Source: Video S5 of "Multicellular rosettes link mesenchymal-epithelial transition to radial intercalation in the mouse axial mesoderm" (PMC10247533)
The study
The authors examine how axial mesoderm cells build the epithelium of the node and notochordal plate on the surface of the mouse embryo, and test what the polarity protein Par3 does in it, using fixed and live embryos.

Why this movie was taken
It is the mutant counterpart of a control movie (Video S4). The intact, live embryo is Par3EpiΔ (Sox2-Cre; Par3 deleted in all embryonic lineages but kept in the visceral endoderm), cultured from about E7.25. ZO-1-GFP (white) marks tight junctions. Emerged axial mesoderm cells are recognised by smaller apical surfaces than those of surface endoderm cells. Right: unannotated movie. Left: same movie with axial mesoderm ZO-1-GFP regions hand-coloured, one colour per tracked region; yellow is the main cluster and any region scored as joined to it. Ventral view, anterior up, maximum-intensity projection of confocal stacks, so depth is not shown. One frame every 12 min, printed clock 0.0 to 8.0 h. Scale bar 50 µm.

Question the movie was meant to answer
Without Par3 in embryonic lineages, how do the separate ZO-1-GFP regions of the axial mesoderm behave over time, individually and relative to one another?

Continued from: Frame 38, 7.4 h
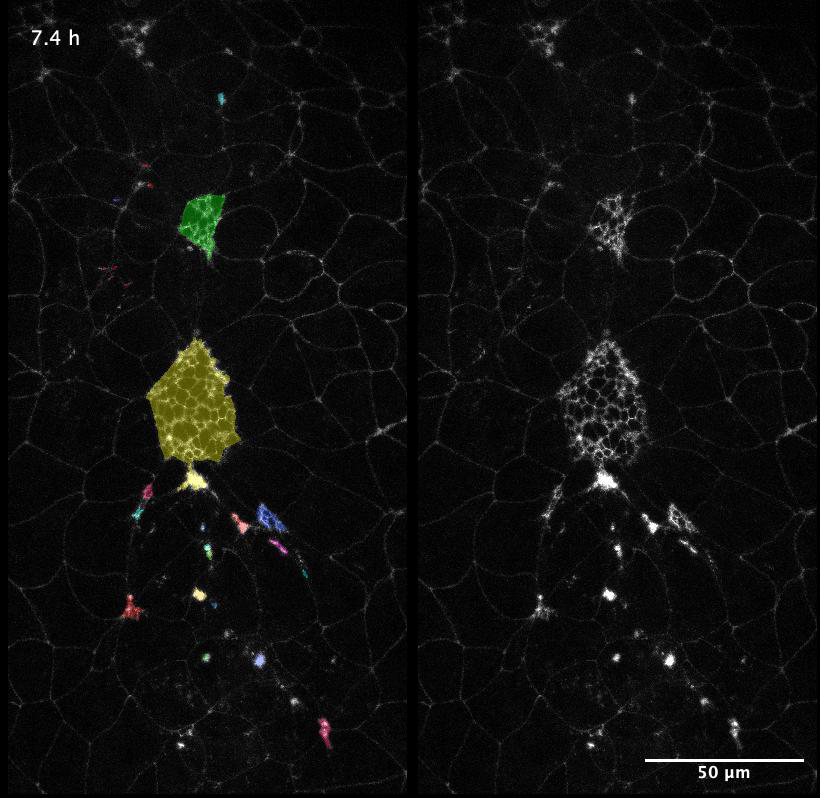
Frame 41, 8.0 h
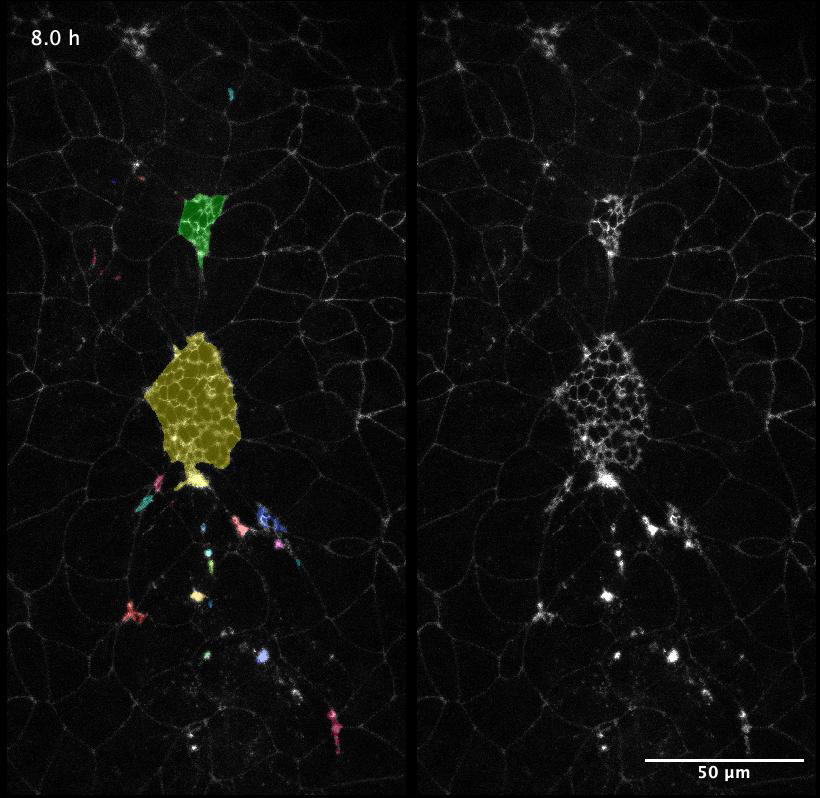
The main cluster now maintains its epithelial sheet and takes in no further neighbour. It stays about 49 µm long and 30 µm wide but covers roughly a tenth more area as its borders remodel: the anterior point blunts by 7.8 h, and a jagged posterior-lateral corner rounds off as broad, closed ZO-1 outlines appear there. Its posterior margin spreads back beside the captured branched patch, so that union holds, although the patch remains compact and bright.

The anterior island draws its posterior end into a tapering ZO-1 strand along the midline, probably following an endoderm border. The gap to the cluster shrinks from about 24 to 20 µm without joining.

Posteriorly, two abutting midline specks pull apart, a lateral patch loosens, and its elongated neighbour compacts to a dot.

After 8 h, Par3-deficient cells have built a coherent sheet and absorbed two neighbours, but well over a dozen islands remain isolated. Par3 is therefore not strictly needed to make junctions or to unite islands here. Whether its loss slows the joining itself, or the emergence and apical opening that bring islands into contact, cannot be read from this embryo alone.

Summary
Axial mesoderm cells emerge between flat surface endoderm cells, form small apical surfaces bounded by ZO-1 junctions, and must join these into one midline epithelium. At 0.0 h this Par3-deficient embryo had 23 separate regions, the main cluster about 20 µm long. By 1.8 h that cluster showed closed cell outlines. Between 2.6 and 3.8 h it widened to about 28 µm without capturing a neighbour, probably by apical opening, possibly with unseen cells adding from below. It then gained length by fusion: the hooked anterior region joined at 5.2 h and blended into the sheet by about 6.4 h, and the branched posterior patch joined at 6.8 h but stayed compact. The anterior island formed its own small sheet and absorbed a neighbour at 5.8 h. Small regions drifted, split, briefly linked or vanished. The surface meanwhile lengthened by about 45% along the midline, carrying distant islands farther apart, although changing tilt may contribute. At 8.0 h the main cluster was about 49 µm long and had grown from about 130 to 920 µm², and about twenty regions remained separate.

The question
Individually, the regions diverge: the main cluster and anterior island build and keep sheets of closed outlines, while most small regions stay small, change shape, fragment or dwindle. Relative to one another, they mostly stay apart. Main-cluster unions are few and slow (5.2 and 6.8 h), the second after hours of near contact; smaller fusions occur at 2.6, 3.4 and 5.8 h, alongside splits and reversals. The frames at 0.0, 1.8, 3.8, 5.4 and 8.0 h show this.

The control embryo (Video S4) behaves differently: its main cluster takes in two large neighbours by 0.8 h and a third by 1.8 h, and by 8.0 h it is over 190 µm long and holds about 93% of the annotated area, against about 70% here. Its regions fall from about 25 to fewer than ten. Two cautions apply. Small posterior patches stay separate for hours in the control too, so their isolation alone is not a mutant trait. The control also starts with twice the emerged area and gains far more (about 1,000 to 6,200 µm², against 500 to 1,300 here), so slow emergence or apical opening could cause poor joining as well as the reverse. One embryo of each kind cannot separate these, and projection and hand scoring leave some contacts uncertain. In cultured kidney cells, depleting Par3 delays tight-junction development [PMC10897455], which fits slow but possible joining.

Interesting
1. The main cluster, the anterior island and, from about 6.8 h, one posterior-lateral patch open their apices, whereas most posterior patches stay compact and ZO-1-rich, even the one captured at 6.8 h. Apical expansion may need a minimum number of connected cells, or posterior cells may be younger. The lateral patch shows that a small island can open, so size is not the whole answer; the cause is a guess. Membrane-labelled 3D imaging could count the cells beneath each patch and time their emergence.

2. By 8.0 h, long thin ZO-1 borders fan back from the main cluster, and several posterior islands lie along them. Endoderm borders may guide islands, their tension may hold islands apart, or both may simply be drawn out as the surface lengthens. I am fairly sure of the alignment, not of any force. Laser cutting of single borders, followed by recoil and island movement, would test this.

3. Far anterior, an untracked ZO-1-rich spot at an endoderm vertex shows small outlines from about 5.0 h and opens into a larger mesh by 6.6 h. The control has a similar untracked cluster anterior to its sheet, already open by 2.0 h, so this is probably another axial mesoderm island opening late rather than a mutant oddity. Confidence is moderate; an endoderm rosette is possible. Emerging midline cells carry both Foxa2 and Brachyury [PMC4617976]; Brachyury staining with an endoderm lineage label would identify it.

